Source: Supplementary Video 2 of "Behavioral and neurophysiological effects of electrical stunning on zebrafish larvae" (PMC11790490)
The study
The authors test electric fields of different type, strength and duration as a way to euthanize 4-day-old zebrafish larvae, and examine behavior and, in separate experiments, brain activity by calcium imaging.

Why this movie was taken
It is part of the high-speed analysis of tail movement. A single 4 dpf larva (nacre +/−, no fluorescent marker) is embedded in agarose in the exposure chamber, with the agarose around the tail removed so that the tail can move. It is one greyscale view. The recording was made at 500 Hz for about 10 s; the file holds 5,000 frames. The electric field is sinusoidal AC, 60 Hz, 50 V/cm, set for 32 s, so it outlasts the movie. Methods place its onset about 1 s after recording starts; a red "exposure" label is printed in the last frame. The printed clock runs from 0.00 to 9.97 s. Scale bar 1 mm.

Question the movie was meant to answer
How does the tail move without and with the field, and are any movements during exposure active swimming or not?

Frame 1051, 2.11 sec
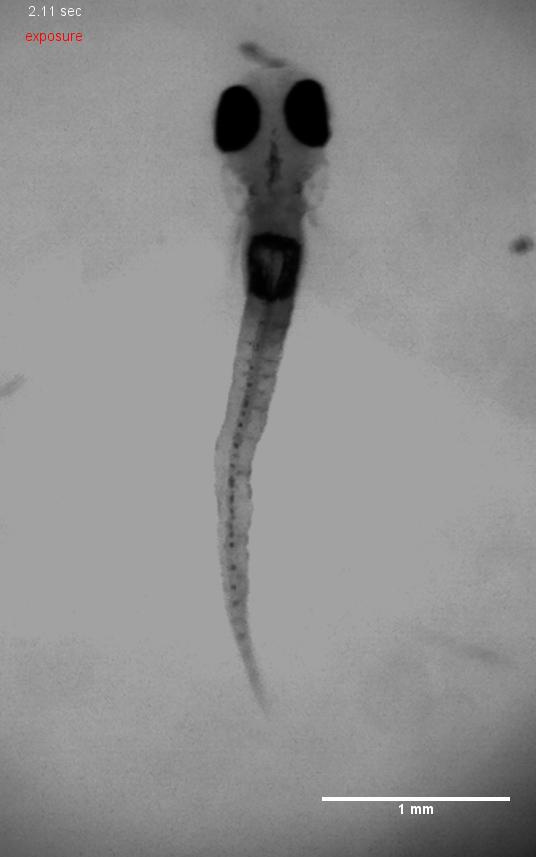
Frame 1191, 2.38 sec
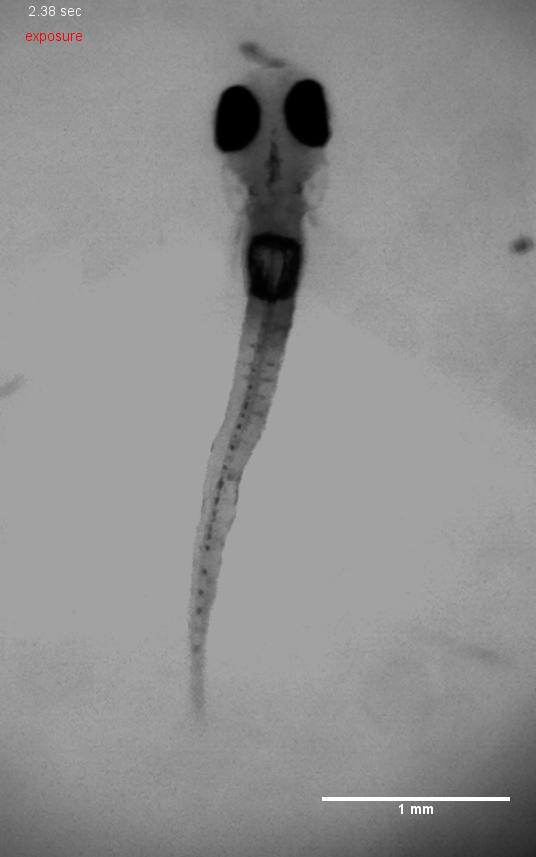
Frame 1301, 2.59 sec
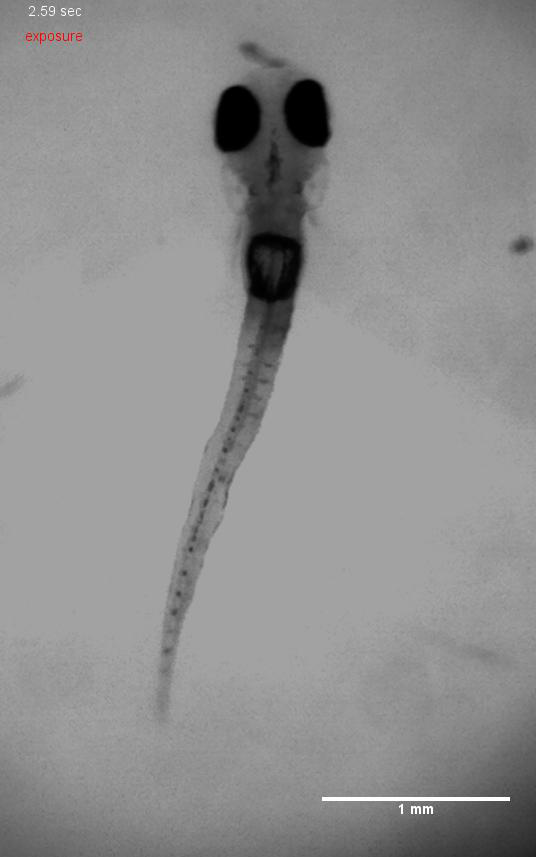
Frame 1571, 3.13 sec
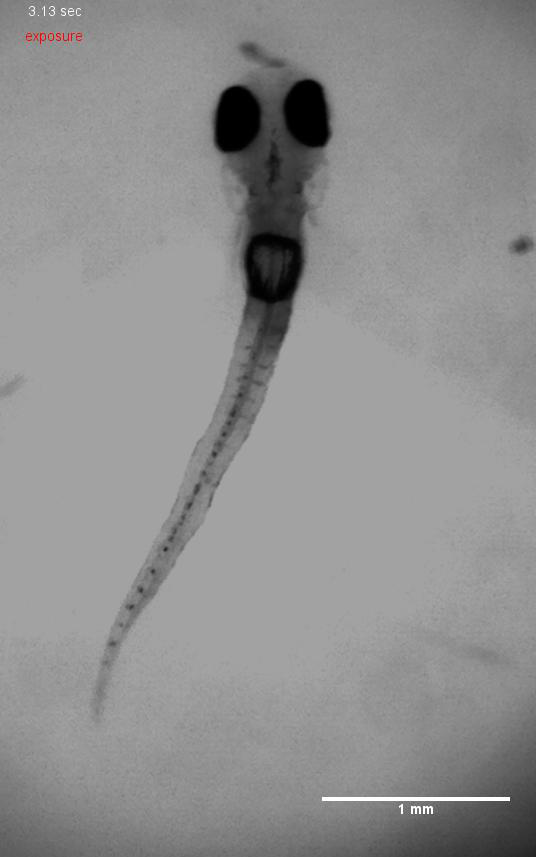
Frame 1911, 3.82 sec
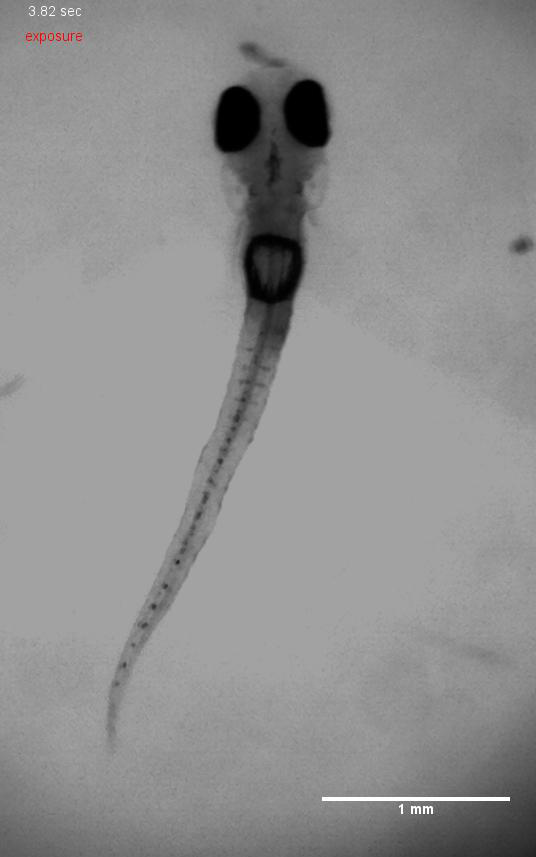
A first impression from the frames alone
A pale stretch between darker tissue appears in the mid-tail and outlasts the contraction. Seen: before the field the mid-tail flanks look evenly grey. From about 1.71 s a paler stretch sits on the second side between darker tissue with creased edges; by 2.29 s its borders are abrupt. Late frames still show pale patches beside the midline, thin transverse lines, and an abrupt change to darker tissue just caudal to them, although the tail has nearly regained its length. The notes record creases and a bulge but not this pale-dark pattern. Inference: some segments may have hypercontracted while a neighbour was overstretched or its fibres pulled off the myosepta; known muscle-attachment injury in zebrafish leaves gaps beside condensed fibres. Roll of the tail, skin folds and shading are serious alternatives.

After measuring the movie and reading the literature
Pale tail patch was there before the shock
In the one larva filmed, the pale stretch of tail was already among the palest parts before the field; it stood out for about two seconds because tissue beside it darkened while the tail was shortened and bent, and tearing of muscle is neither shown nor fully excluded.

No movie or assay available can show whether muscle fibres are torn, and the pattern can be examined in only one larva: neither of two other movies shows tail muscle. One test also went against my first reading. Whole-tail tilt is not the explanation, because a large shift of the midline pigment row occurs at one of six levels only.

What is seen is clear. I straightened the tail and followed the same tissue through the contraction using midline pigment spots. At 1.7-2.6 s a pale stretch lies between darker areas on the right flank, with an abrupt rostral edge. Contrast rises from 0.048 to 0.106.

It is not a new patch. Before the field this stretch was already the second palest of 26 windows on that flank, bordered caudally by a pigment streak. During contraction it darkens; the rostral neighbour darkens much more, while contrast with the caudal neighbour actually falls. The stretch is shortened to 0.90-0.95 of rest when contrast is greatest, so overstretch is not seen then.

Contrast follows local posture: r = -0.92 with midline offset at 1.5-4.2 s, -0.60 after removing slow trends, and -0.67 in the swim bout before the field. The left flank changes the opposite way. I therefore infer that local bending and shortening of a naturally pale region account for most of it. The fit is incomplete: the slope is about three times steeper than in the bout, contrast at one shared offset differs with time, and shortening does not predict brightness across segments. Uneven hypercontraction may contribute.

By 5.5-6 s, with the field still on, contrast is back to 0.051. It then creeps to 0.066, and posture does not explain this. A small block just caudal to the stretch also stays darker. Both flanks darken about 5% from 4.5 to 8 s against a stable background, while edges sharpen. Clouding and focus change are both open.

The paper reports shortening and contraction, and shows this larva in Fig. 3c, but does not mention the shading. The nearest work opened, PMC8947762, used birefringence and dye and found no immediate dramatic damage after milder stimulation. Those tests are needed here.

Verdict: the appearance is partly confirmed; a newly formed patch is not, and tearing is unsupported though not excluded.

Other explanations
(a) Fibre detachment or overstretch, about 0.08. For: abrupt rostral edge; late residual not explained by posture; estimated right flank at 180-220 is 1.03 at 3.1-3.8 s and 1.05 late, with 140-180 at 0.92-0.95, about 2 px and dependent on an assumed flank offset. Against: pale before the field; shortened at greatest contrast; never brightens; contrast returns to near baseline by 5.5-6 s. Absence of tearing is not shown.
(b) Uneven hypercontraction or clouding without tearing, about 0.15 as a contributor. For: rostral neighbour darkens most during the event; block 228-245 darkens more than the pale stretch and persists; steeper slope than in the bout. Against: the rostral band largely recovers by 5.5-6 s with the field still on (0.806 of 0.841); the block may be shifted pigment or skin.
(c) Rigid tilt of the whole tail: not supported (1 of 6 levels).
(d) Lighting or compression for the main event, below 0.03: background stable to 8 s; pattern is in averages of 18-22 frames at 1.7-2.6 s.
(e) Focus change for late sharper edges and darkening: plausible. Edge gradients were already higher at 4.5-5 s (0.080, 0.090) than before the field (0.056, 0.063), but midline axial gradient did not rise.

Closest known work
Nearest opened: PMC8947762 (passages). Electrical stimulation of zebrafish embryos and larvae, with birefringence and Evans blue before and after: wild-type unaffected, no immediate dramatic damage in any paradigm. Same question and the right tests; differs in milder, brief training stimulation. What is left new here is only an untested description of local shading in one larva under a lethal field.
PMC4633184 (passages): gaps between fibres and altered birefringence in dystrophic larvae; genetic, not shock.
PMC4121177 (passages): external pulses contract larval muscle directly; no pale segments or injury reported in passages read.
PMC11790490 (opened): same larva; shortening reported, shading not.
PMC10499977 (listing only): toxin-driven fibre hypercontraction; a lead, not a test.

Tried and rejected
Whole-tail tilt as the cause: came out against (1 of 6 levels). Flank shortening alone: no relation (r = 0.09). Overstretch at greatest contrast: not seen at this resolution. Posture as cause of the late contrast rise: came out against. Lighting drift as cause of the 4.5-8 s darkening: background stable. Other movies as controls: cannot show tail muscle. Not tested: frames around onset (about 1.25-1.38 s), which were not registered. The oscillation at 4.2-4.7 Hz fits aliased 60 Hz motion, but aliasing is inference.

